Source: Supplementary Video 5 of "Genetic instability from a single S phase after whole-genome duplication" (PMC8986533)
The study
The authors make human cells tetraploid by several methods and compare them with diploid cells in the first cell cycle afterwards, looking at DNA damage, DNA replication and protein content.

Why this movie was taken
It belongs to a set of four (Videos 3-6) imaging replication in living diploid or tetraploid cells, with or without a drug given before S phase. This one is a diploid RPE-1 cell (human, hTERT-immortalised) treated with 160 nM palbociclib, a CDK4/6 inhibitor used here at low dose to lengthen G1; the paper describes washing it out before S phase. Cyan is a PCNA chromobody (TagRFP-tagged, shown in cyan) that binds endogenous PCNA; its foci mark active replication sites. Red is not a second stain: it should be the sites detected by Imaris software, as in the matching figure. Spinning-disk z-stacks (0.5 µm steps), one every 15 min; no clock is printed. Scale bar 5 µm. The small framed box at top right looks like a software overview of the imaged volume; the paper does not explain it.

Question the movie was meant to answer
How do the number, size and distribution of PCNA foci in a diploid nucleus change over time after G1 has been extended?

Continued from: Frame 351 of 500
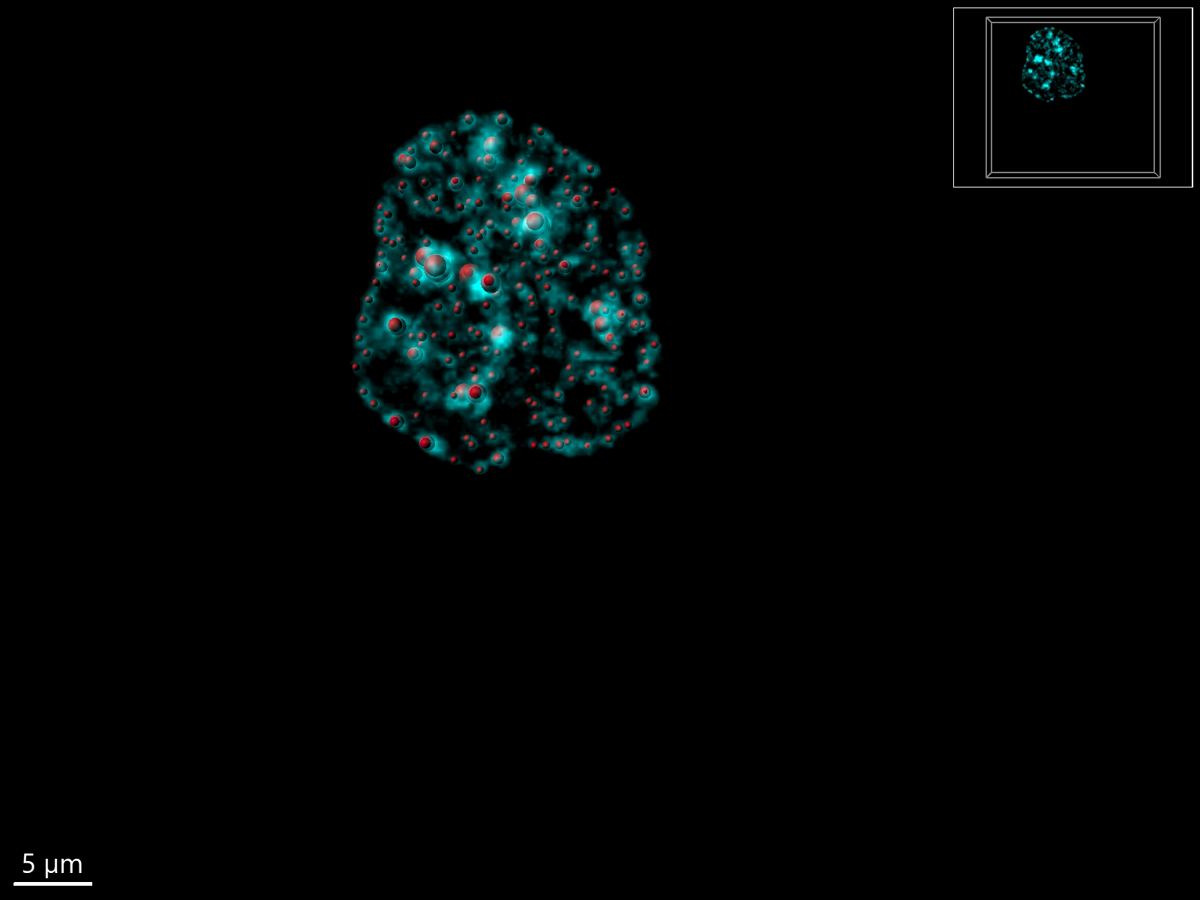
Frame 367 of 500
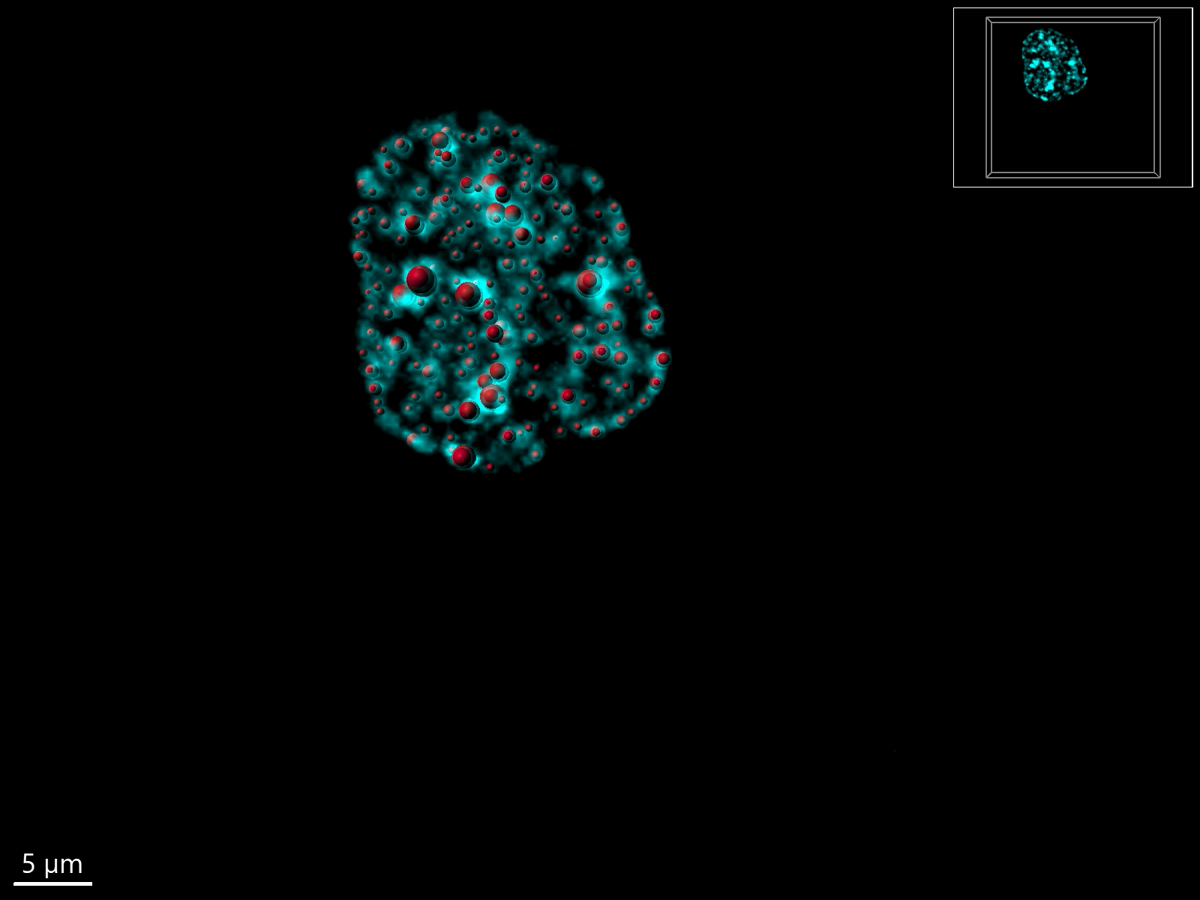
The nucleus moves from mid toward mid-to-late S phase, with replication building up in large domains while many small fork clusters stay active. Accepted sites hold near 150, but more of them are large, so the change is in focus size and brightness rather than number.

The clearest change is along the central axis. Separate PCNA patches there fill in and become a nearly continuous chain of large sites running toward the base, beside a PCNA-poor void. If that void is a nucleolus, this chain is probably perinucleolar heterochromatin. The step-by-step filling would fit neighbouring domains firing in succession, as proposed from other work, although independent firing would look similar.

In the opposite lobe, several moderate sites give way to one dominant site within brighter PCNA, through local clamp loading or merging of close foci. A large focus at the basal rim strengthens late, while one near the far end peaks and then weakens, so domains remain staggered. Late S is not yet established.

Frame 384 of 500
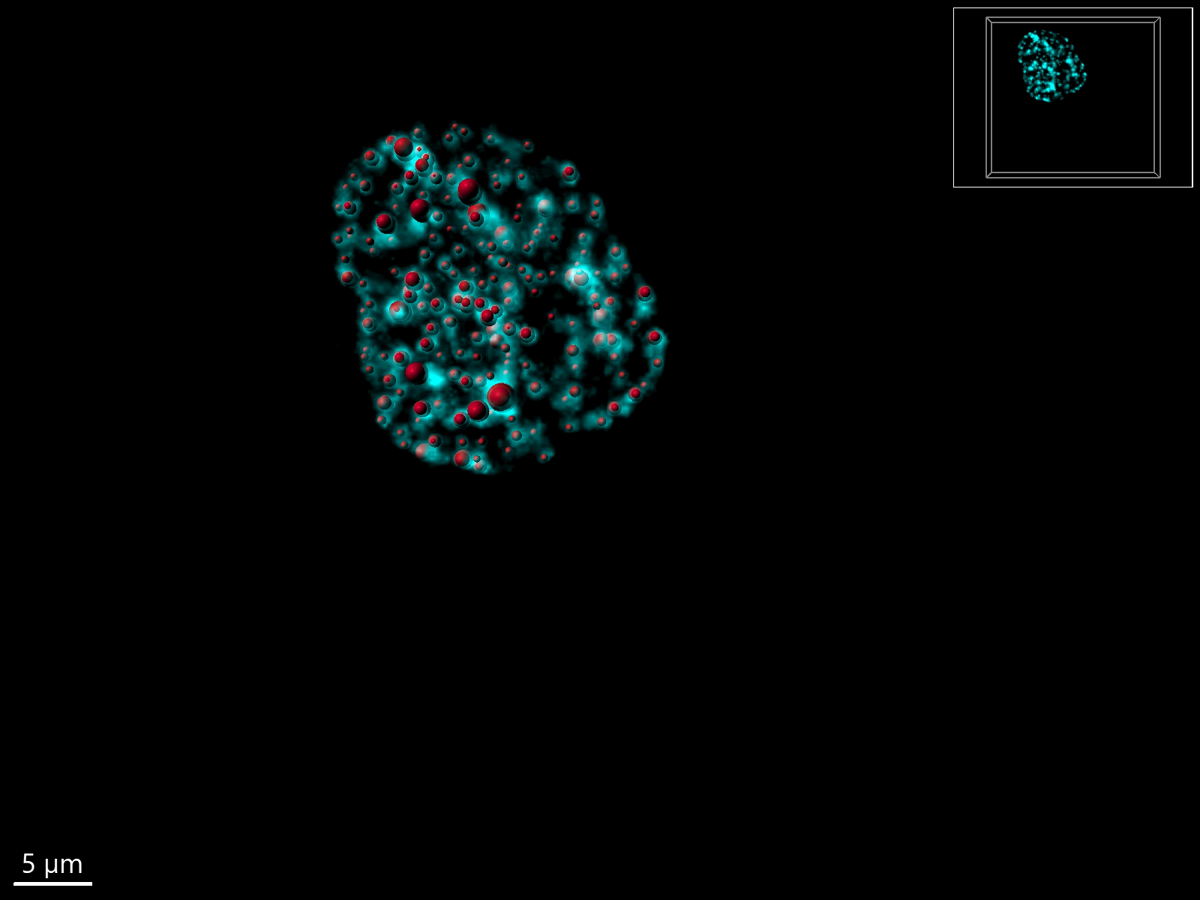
The nucleus hands replication from one set of compact domains to another, with no net decline, so it remains in mid-to-late S. Accepted sites stay at about 150–170.

The long-lived territory that began in the former side bulge, with the large site just inward of it, shows this best: one large site first splits into several, then both give way to small foci near the centre and weaker PCNA. The upper part of the axial chain also thins after a last large focus there, while its basal cluster stays bright. These domains have probably nearly finished copying, so clamps are unloaded, in part by the ATAD5 complex known from other work (PMC6546911). The chain was therefore a passing overlap of active domains rather than a lasting structure.

Meanwhile, large foci build toward the far end, and another appears late in the lower interior beside a bright PCNA patch. The basal rim focus weakens early. In the opposite lobe, now the nucleus's side lobe, PCNA remains but spreads across several patches. The nucleus also tilts and changes outline slightly, so depth could alter individual foci, but losses and gains together favour staggered domain replication.

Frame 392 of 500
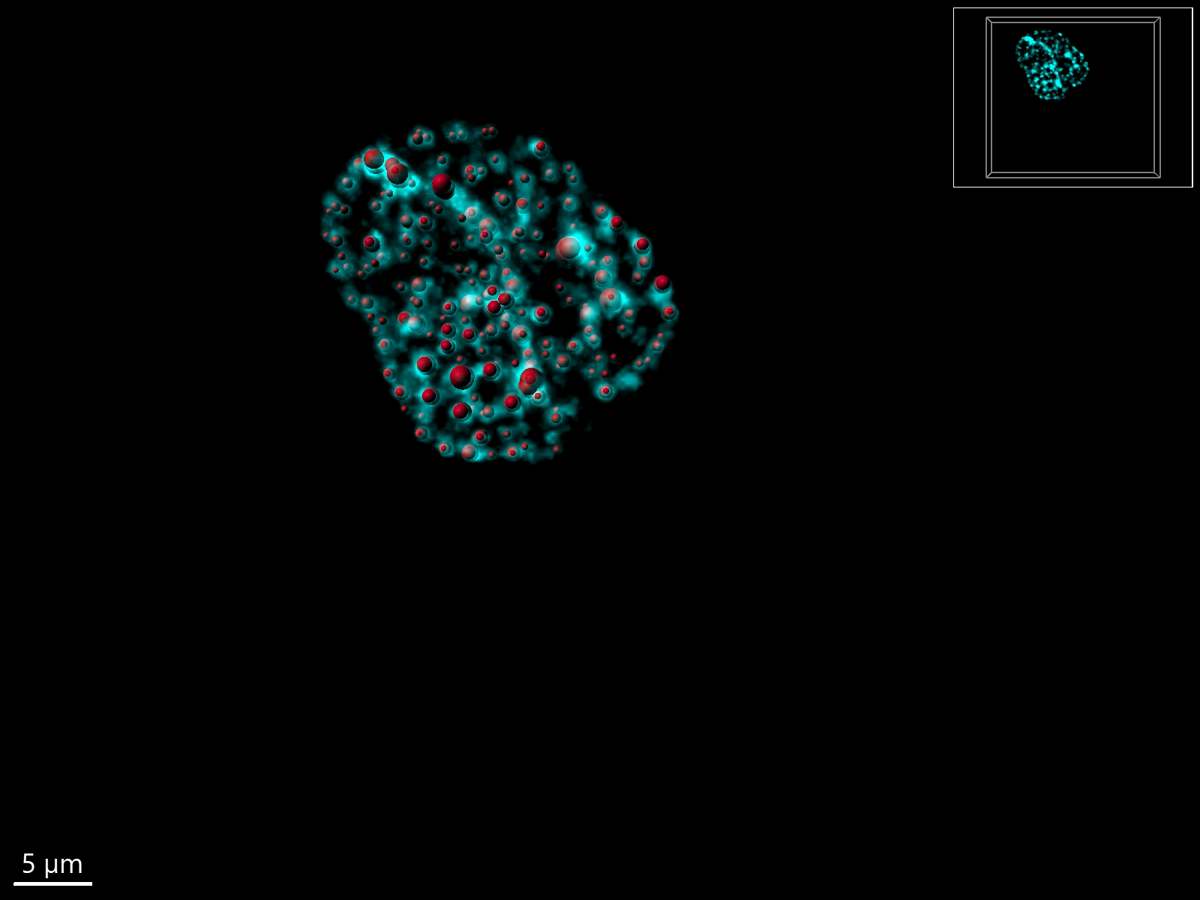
The nucleus stays in mid-to-late S phase, with replication still shifting among compact domains while accepted sites hold near 150.

At the far end, two large foci set back from the rim give way to small or moderate ones, probably because those domains are nearly copied. The neighbouring foci persist, and PCNA between them and the centre resolves into a narrow tract of sites. This may be heterochromatin along a nucleolar border or an envelope fold, though turning could also align separate domains.

PCNA also brightens again beside the small central cluster, so my suggestion that replication there was nearly finished was too firm.

In the side lobe, dispersed PCNA gathers into two larger sites. A large lower-interior focus probably persists, but the bright patch beside it is replaced by moderate sites around a small void.

The whole nucleus turns slightly, probably under cytoskeletal pull, making individual matches less certain. Many small foci remain, so late S is still not established.

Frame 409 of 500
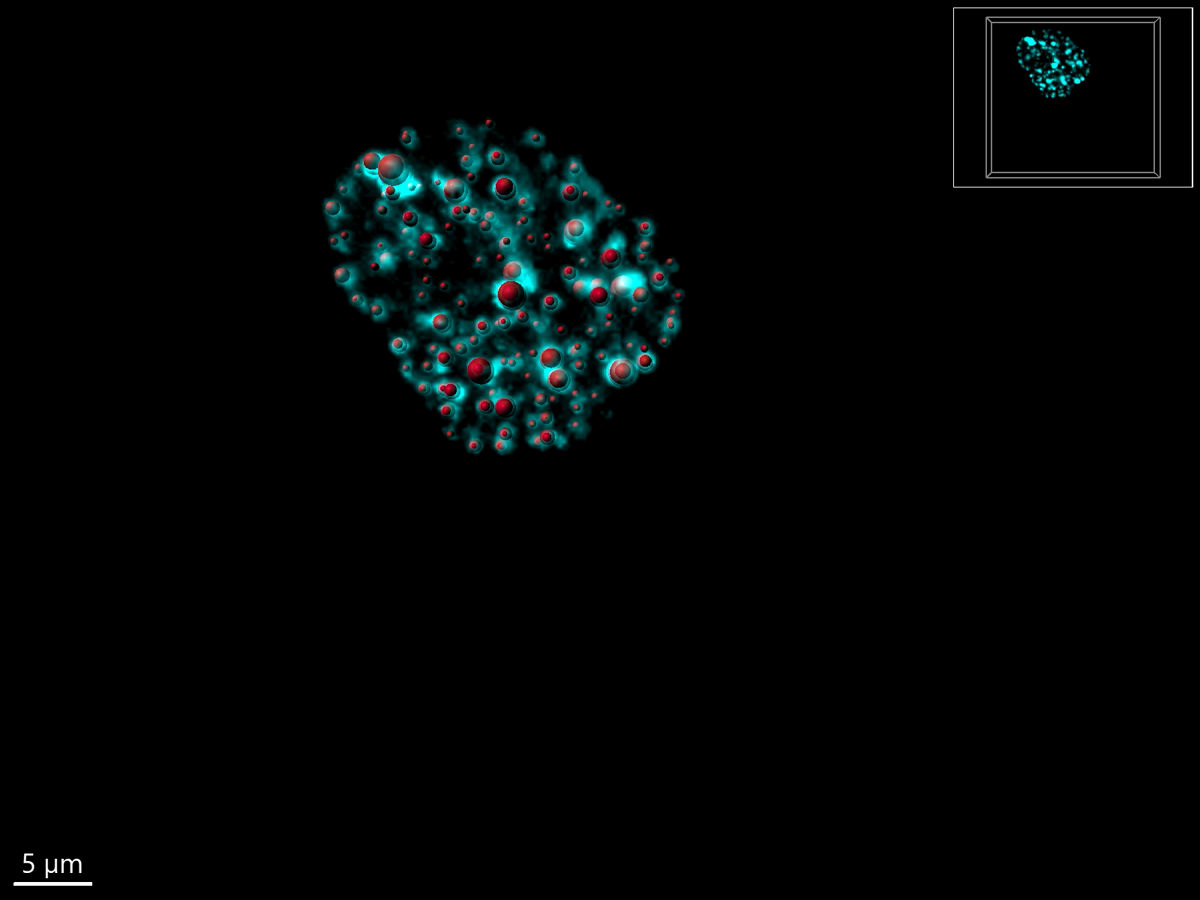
The nucleus moves closer to late S phase, with PCNA withdrawing from the fine network between foci and concentrating in fewer, more isolated domains. Accepted sites slip slightly below 150, perhaps to 130–140, a drop still within earlier swings; the stronger evidence is the darker nucleoplasm and the gaps opening between rim beads. Small fork clusters are probably finishing faster than new ones start, while compact chromatin continues copying.

At the centre, several small foci give way to one dominant site and then a brighter, larger domain, supporting renewed replication there. A focus at the basal edge of the side lobe grows steadily from small to large, probably a late-firing domain near the lamina. The far-end cluster and the large lower-interior focus persist, whereas the basal axial cluster dims and separates into two sites.

The narrow tract from the far end also breaks into separate foci, so it was probably a temporary alignment of active domains rather than a lasting border. Many small foci remain, so late S is approaching but not pure.

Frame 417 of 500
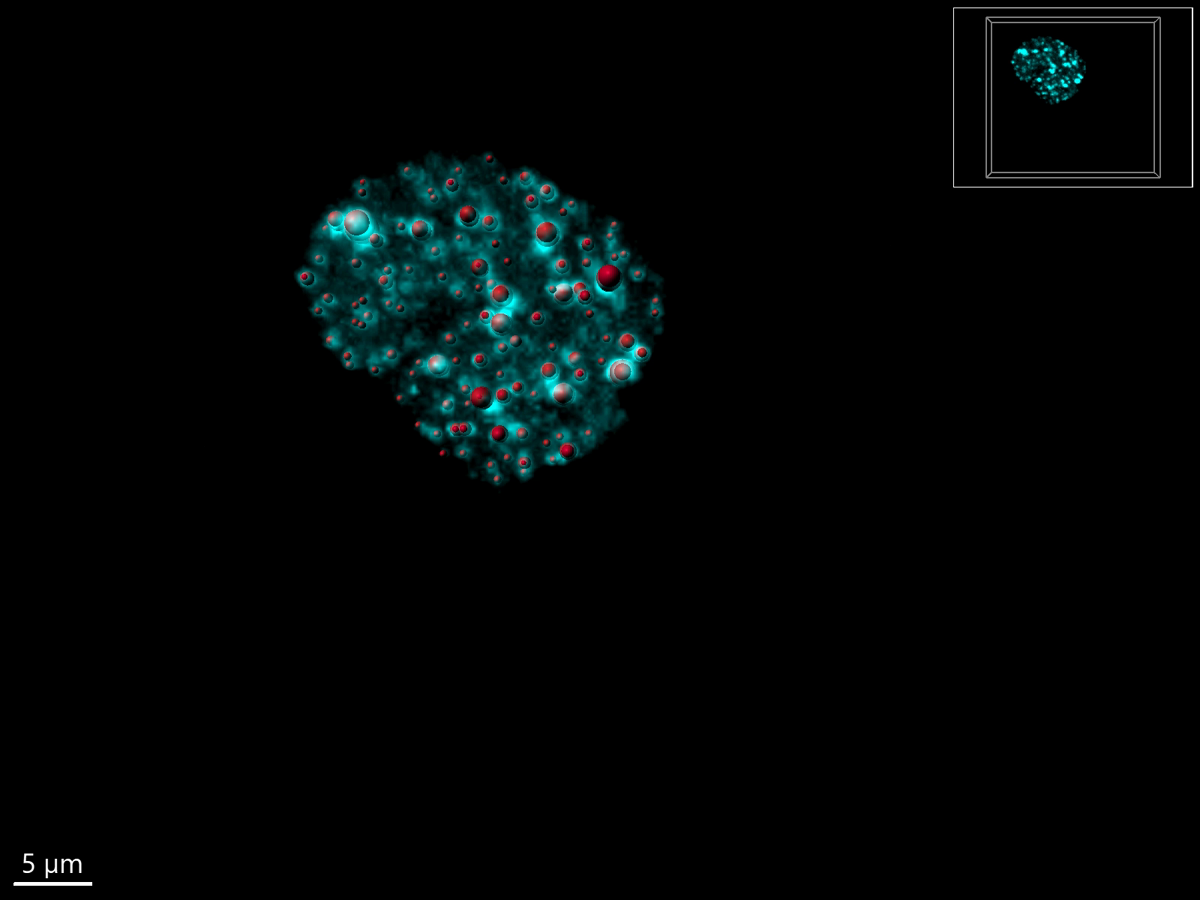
The nucleus continues toward late S phase: fewer fork clusters remain distinct, while the compact domains keep copying. Accepted sites fall to roughly 110–120, with the losses mainly among small and moderate foci, most clearly in the interior near the far end.

PCNA also returns as a faint haze through nucleoplasm that was dark before, so the withdrawal I described did not last. Clamps unloaded from finished forks would probably rejoin the diffuse pool this way. A change in contrast could also raise the haze and hide weak foci, so the falling count alone does not prove that forks are finishing.

Large domains still change separately. The far-end, lower-interior and basal side-lobe foci persist, while the dominant central site gives way to two moderate ones. In the side lobe, the bright multi-site patch resolves into one large focus near the rim and a smaller cluster inward. The whole nucleus turns modestly, so these matches are probable. Many small foci remain, so late S is still not pure.

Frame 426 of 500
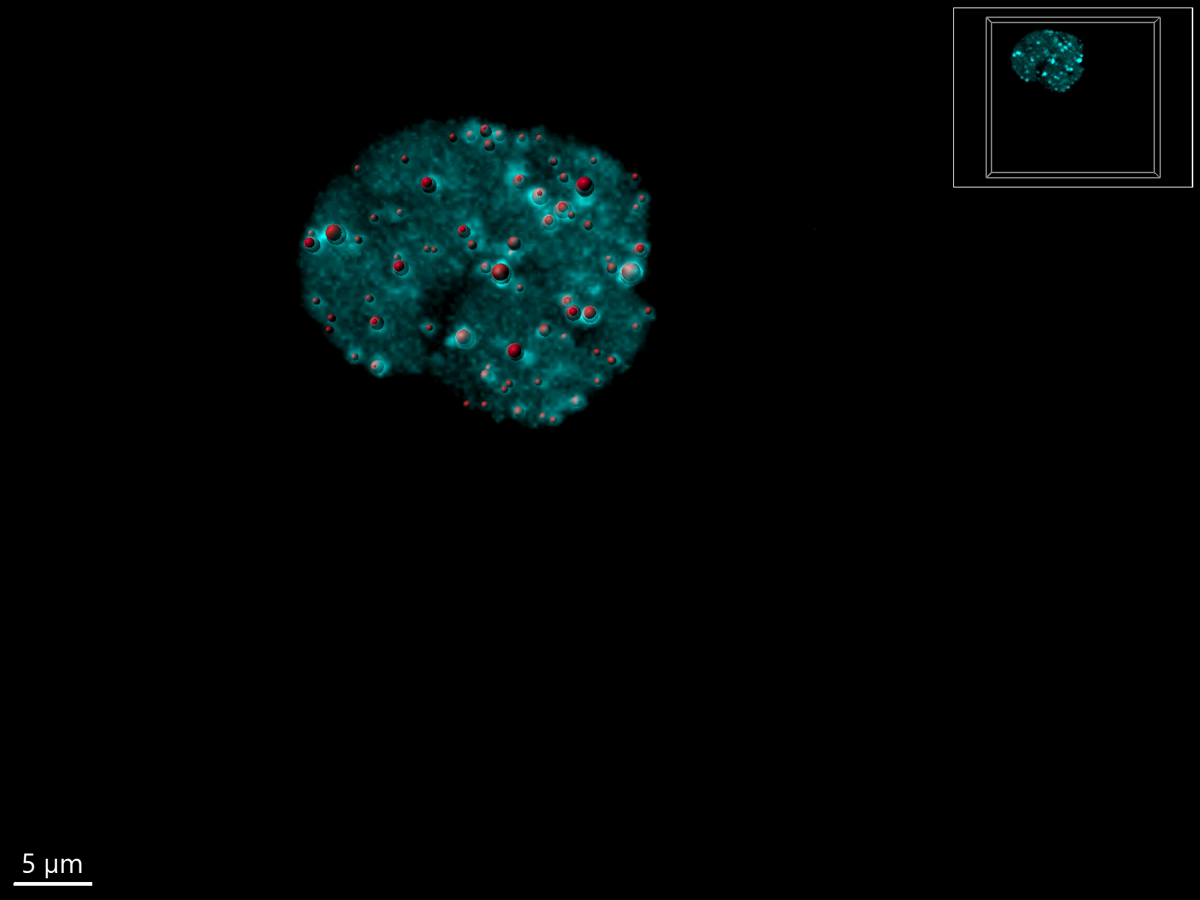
The nucleus is now in late S phase: most small fork clusters have been lost, and replication is confined to a limited set of compact domains. Accepted sites drop from roughly 110–120 to about 70, mostly from the interior, while PCNA rises as a nearly even haze across the nucleoplasm. Clamps unloaded from finished forks would refill the diffuse pool in this way. A contrast shift could hide weak foci, but the large foci also shrink, which favours real completion and extends the return of diffuse PCNA that began in the last interval.

The remaining domains finish at different rates. The far-end focus dims strongly, the central pair is reduced to one main site, and the large lower-interior site weakens. The basal side-lobe focus, probably lamina-associated, stays bright, and a group of moderate sites persists inward from it.

The nucleus turns and shifts about 3 µm, so matches are probable. The PCNA-poor basal cleft stands out against the haze, as a nucleolus excluding free PCNA would.

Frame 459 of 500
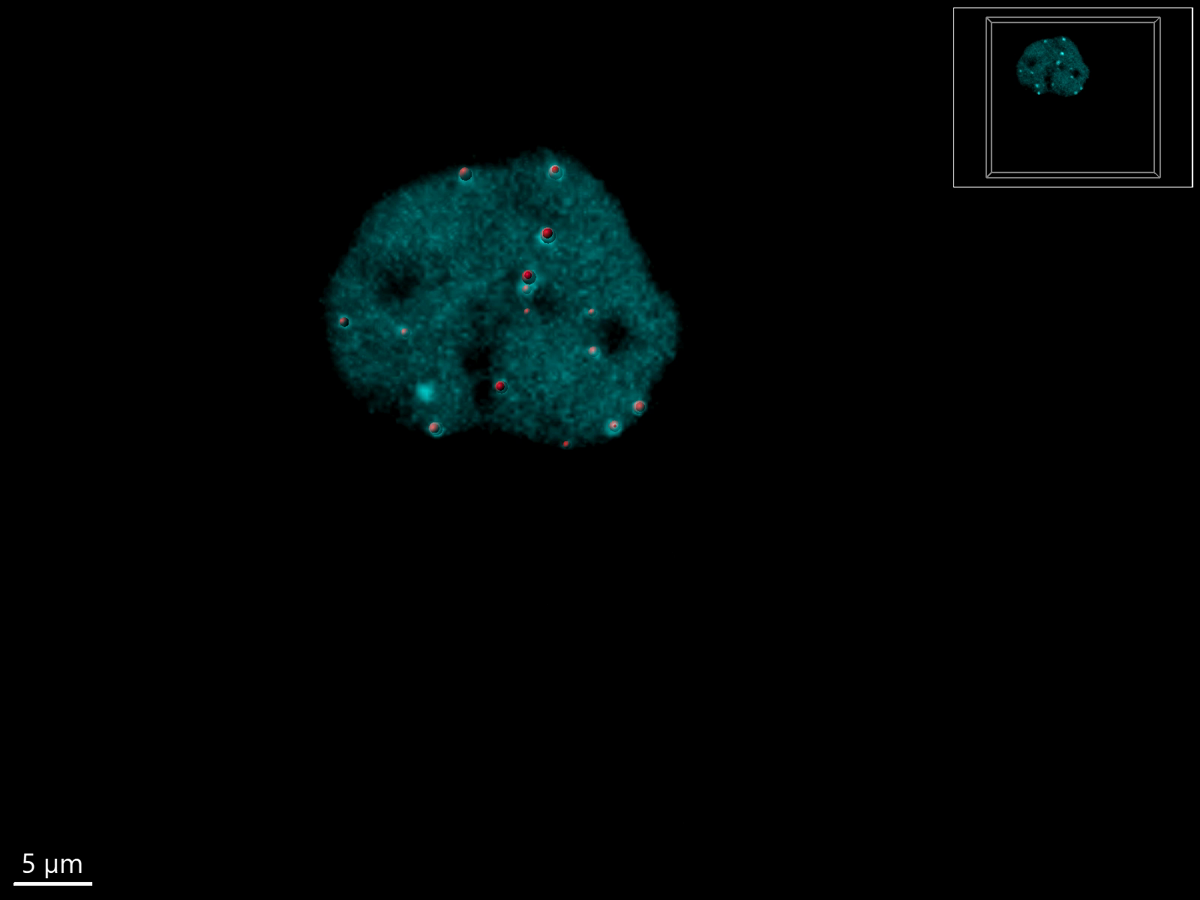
The nucleus is finishing S phase, with replication reduced to a few last domains. Accepted sites fall steadily from about 70 to 50, 30 and then roughly 15, where the decline slows. Large foci vanish along with small ones while PCNA becomes an even, fine-grained nucleoplasmic pool, so completed replication and clamp unloading now explain the loss better than a contrast shift.

The survivors sit mostly at the rim or beside PCNA-poor voids, as expected for late-replicating lamina-associated and perinucleolar heterochromatin. A basal rim focus beside the cleft persists throughout, whereas the bright focus on the opposite side-lobe rim fades away. Near the centre, sites shrink and then strengthen again beside a void, probably through late local loading or movement in depth. A bright patch inward from the basal rim carries no accepted site at the end, so the count misses some PCNA accumulation.

Several rounded voids now stand out against the haze, supporting nucleoli that exclude free PCNA. With foci remaining, G2 is near but not established.

